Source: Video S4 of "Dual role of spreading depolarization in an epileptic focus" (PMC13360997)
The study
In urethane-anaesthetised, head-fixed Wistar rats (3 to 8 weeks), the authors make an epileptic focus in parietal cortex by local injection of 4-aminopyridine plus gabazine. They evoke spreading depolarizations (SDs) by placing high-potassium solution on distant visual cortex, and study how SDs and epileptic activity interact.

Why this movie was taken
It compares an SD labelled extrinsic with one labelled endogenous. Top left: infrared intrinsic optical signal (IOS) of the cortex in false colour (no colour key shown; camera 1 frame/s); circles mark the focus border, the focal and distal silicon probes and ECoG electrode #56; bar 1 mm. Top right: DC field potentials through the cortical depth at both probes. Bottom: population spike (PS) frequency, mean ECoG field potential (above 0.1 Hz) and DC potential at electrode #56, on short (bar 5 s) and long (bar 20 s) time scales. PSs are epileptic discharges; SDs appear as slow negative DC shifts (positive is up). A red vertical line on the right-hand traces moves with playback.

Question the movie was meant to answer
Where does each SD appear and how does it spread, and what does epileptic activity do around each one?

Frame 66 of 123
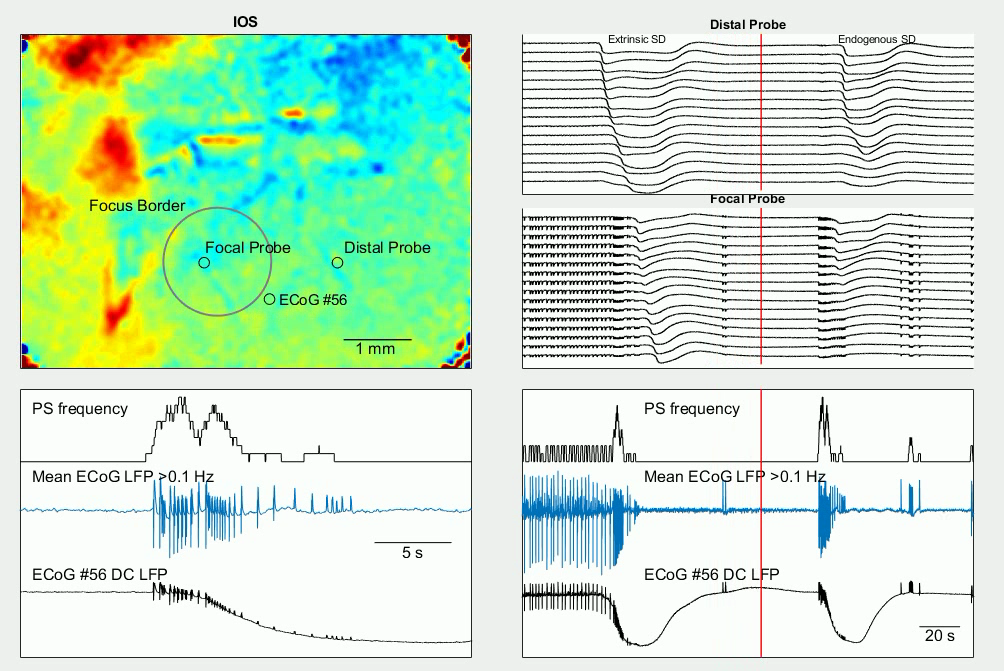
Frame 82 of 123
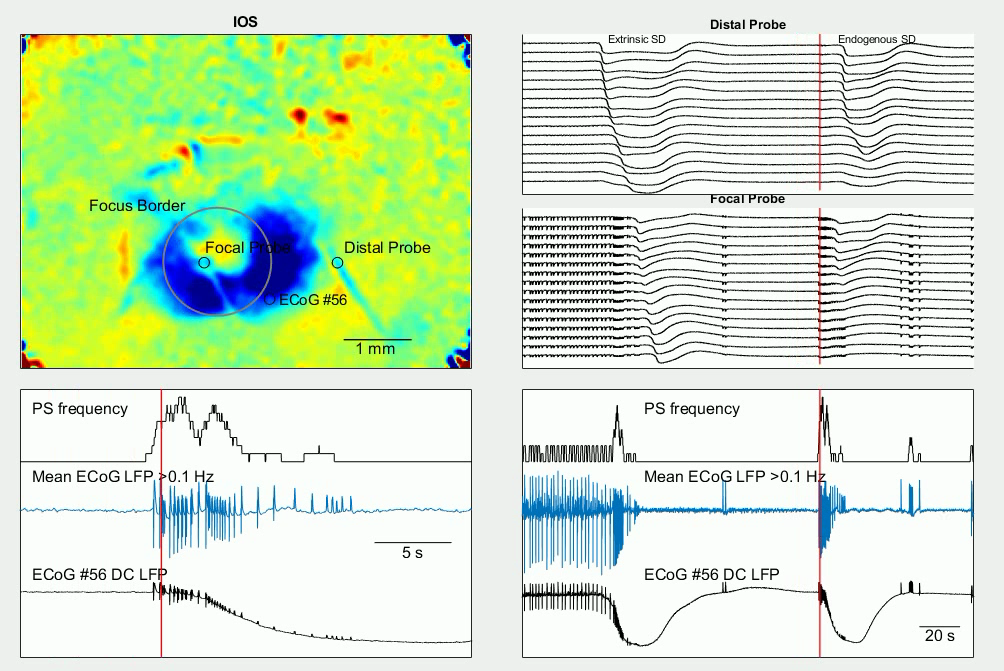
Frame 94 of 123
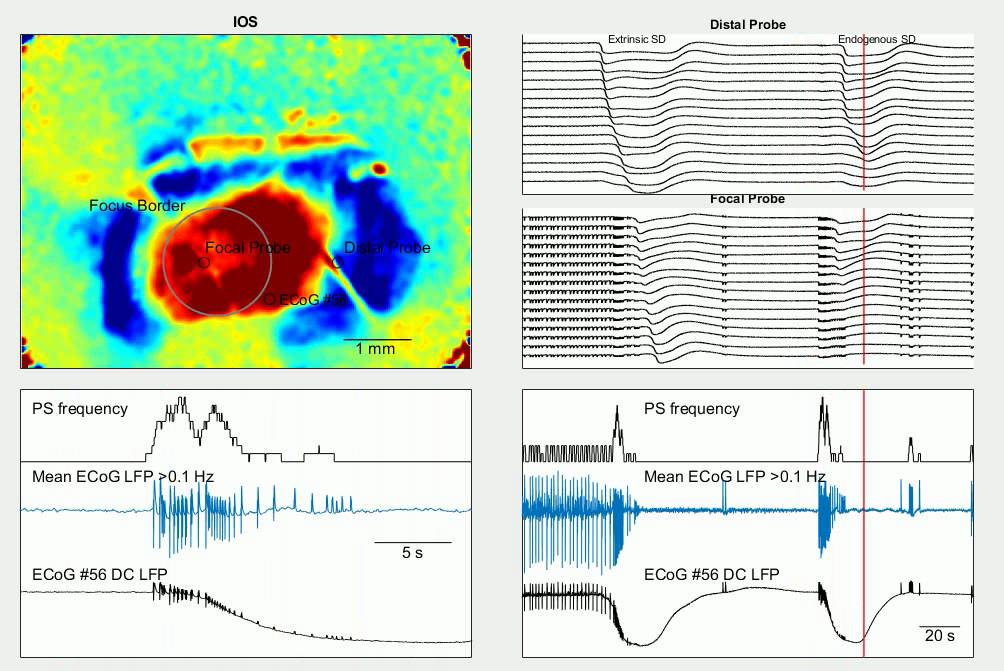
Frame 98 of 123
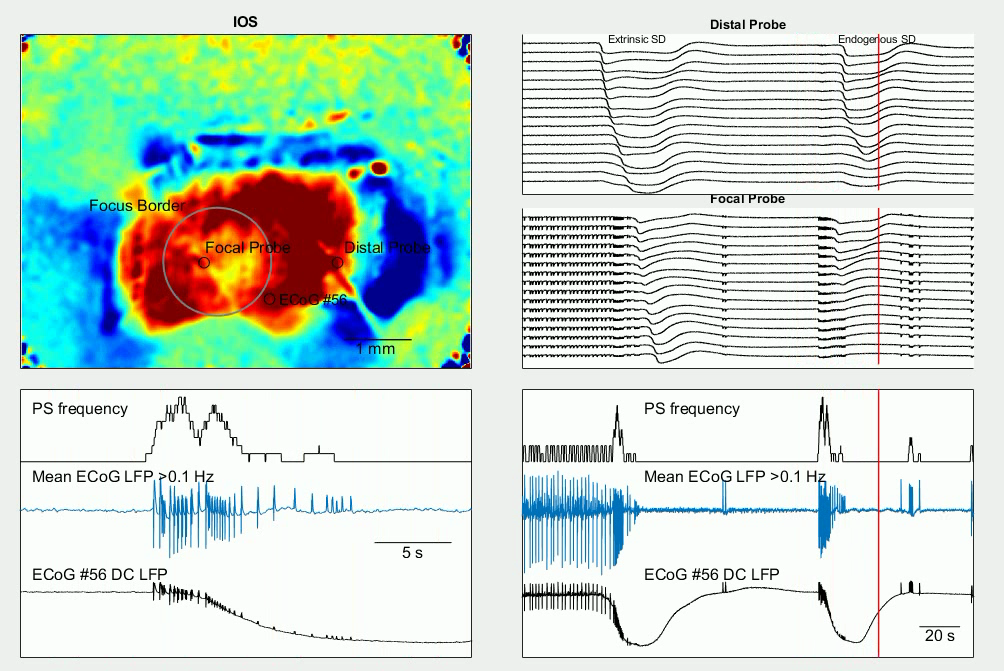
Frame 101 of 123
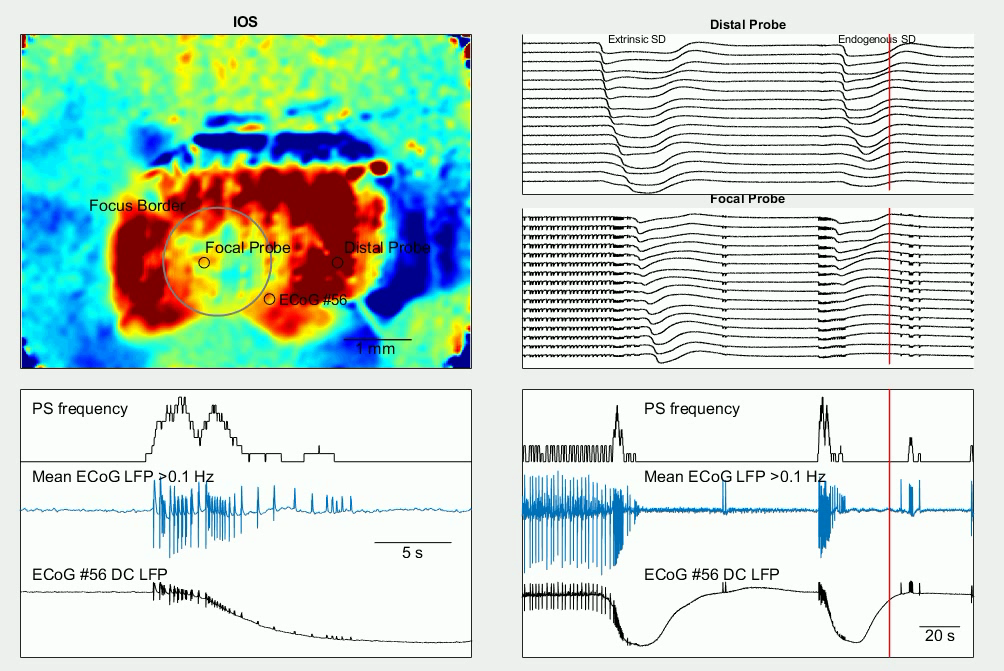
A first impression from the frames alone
An SD ignites in a focus that had been electrically silent for about 45 s, and its optical change precedes the discharge burst. Frames: the faint front-signed IOS arc is present at frame 77 and occupies much of the focus border by frame 81. The short-scale playback line is still before the first PS, and DC at #56 and the focal probe is near baseline. Background: endogenous SDs are often thought to be triggered by intense discharging. Inference: local potassium or glutamate rise, or 4-aminopyridine-boosted release without synchronous spikes, may start the SD, and the burst may be a response to it. Caveat: the IOS also led DC by 6-9 s in the extrinsic SD, so the true order is unresolved.

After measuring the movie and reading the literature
Optical "lead" over seizure is probably misaligned clocks
In one event a wave of brain depolarization seems to appear optically in a quiet epileptic spot 5-9 seconds before the seizure burst, but in this movie the optical signal runs about 7 seconds ahead of the electrical trace of both waves at all three recorded sites, so after correction wave and burst start together within a few seconds and their order cannot be told.

A spreading depolarization (SD) that starts inside an epileptic focus raises the question whether epileptic firing started it or it started the firing. The first reader saw the optical wave before the burst and suggested the SD came first. The decisive tests, raw synchronised images and DC at every electrode for this event, are not available, and there is only one such event.

The display does show the lead. In the southern and eastern focus the optical signal is flat through frame 76, then falls steadily, while a control patch does not. The first population spike comes at about frame 81.75. The raw lead is 5.6 s at half-change and about 9 s at first visibility. The mean ECoG had carried no population spike for about 46 s; multi-unit firing is not shown, so "electrically silent" is too strong.

The timing cannot be taken at face value. The extrinsic SD, arriving from outside the focus, is a control within the movie. Optical half-change precedes the local DC slope in 6 of 6 site-by-SD pairs, by 7.2 s on average, range 3.7 to 8.7 s. At the distal probe the waves travel in opposite directions yet give 8.7 and 8.0 s, so a misplaced mark is not the main cause there. In Video S2 the optical change instead follows DC at 28 of 30 electrodes, by a median of 2.5 s; with a 15% criterion the median is 0 s and it leads at 6 of 30. I infer an offset of several seconds in Video S4. Its cause is untested, and Methods describe neither synchronisation nor filtering.

Subtracting the lead places the SD at its earliest site 0.7 to 1.6 s after the first spike, with single-pair limits of -1.9 to +3.1 s. First visibility less the mean lead would instead give about 1.6 s before it. SD and burst begin together within the resolution of the movie. The DC shift follows the first spike at 3 of 3 displayed sites, but none is shown to be the ignition site. Ignition by potassium or glutamate without synchronous spikes is neither supported nor excluded.

The paper reports this event as an SD originating in the focus and associated with a seizurelike event; the Figure S4 legend says the snapshot time is marked on the traces, but I could not view that image. The text does not discuss the order. Elsewhere either event may come first in slices, and Scn1a mice have isolated SDs. Nothing new is established; one case of an SD starting in a quiet focus, close in time to its burst, remains.

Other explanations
Two separate questions. Why IOS leads: offset or processing about 75%; true optical lead (c) about 20%; noise (d) under 3%. Which came first in tissue: (a) about 40%, (b) about 30%, simultaneous or common trigger about 30%.
(a) SD first, its pre-SD excitation causes the burst. For: the paper's mechanism for extrinsic SDs, multi-unit rise 2.9 s before surface SD; 46 s without PSs makes a long prior discharge an unlikely trigger; two of the corrections put the SD 1.6-1.9 s before the first PS. Against: DC follows the first PS at 3 of 3 displayed sites; mean corrections put the SD after it.
(b) Burst first, triggering the SD within seconds. For: dense PSs from f81.75 precede DC at 3 of 3 sites. Against: none is shown to be the ignition site.
(c) IOS truly precedes DC by blood-volume or swelling change. For: the lead at face value. Against: a comparable lead in the extrinsic SD outside the focus (distal 8.7 s), and 28 of 30 electrodes in S2 the other way.
(d) Noise, drift or colour rescaling. Against: smooth local fall, flat control.

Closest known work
PMC13360997 (source, opened): nearest. Same event: SD from the focus with an SLE; left over is only the order, which this movie cannot settle.
PMC8663723 (opened at keyword passages): spontaneous SDs and SLEs in mouse slices; "either one could precede the other", 73% of slices with both had SD first, and a train of bursts occurs at SD onset. Same: SD without prior seizure, bursts at onset. Differs: hippocampal slice in zero magnesium, no silenced focus.
PMC10445687 (opened at keyword passages): Scn1a mice have isolated SDs without preceding seizure, preceded by over a minute of EEG change. Differs: genetic model, two-electrode DC recording, no imaging.
PMC13285254, PMC13607438 (abstract openings only): SD associated with or triggered by seizures.
PMC10128878 (abstract opening only): preictal vascular and DC changes in absence seizures.
New after these: nothing established.

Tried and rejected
Noise or rescaling: rejected by the control patch. Probe-position error: rejected as main cause at the distal site, where opposite directions give 8.7 and 8.0 s; at #56 the two leads differ (3.7 and 7.6 s), so position error may contribute there. The endogenous fit of distal channel 1 failed next to the text label and was discarded; channels 3-4 mis-tracked in the extrinsic SD, so channels 1-2 were used. 10% DC crossings at #56 and the focal probe are contaminated by PSs and were not used. The automatic scale-bar search in Video S2 failed; 1 s/frame comes from the 10 s bar read on the picture and 6.6 px cursor steps. The S2 top row lies on a bright artefact and scatters from -4 to +3 frames; it was kept in the median.

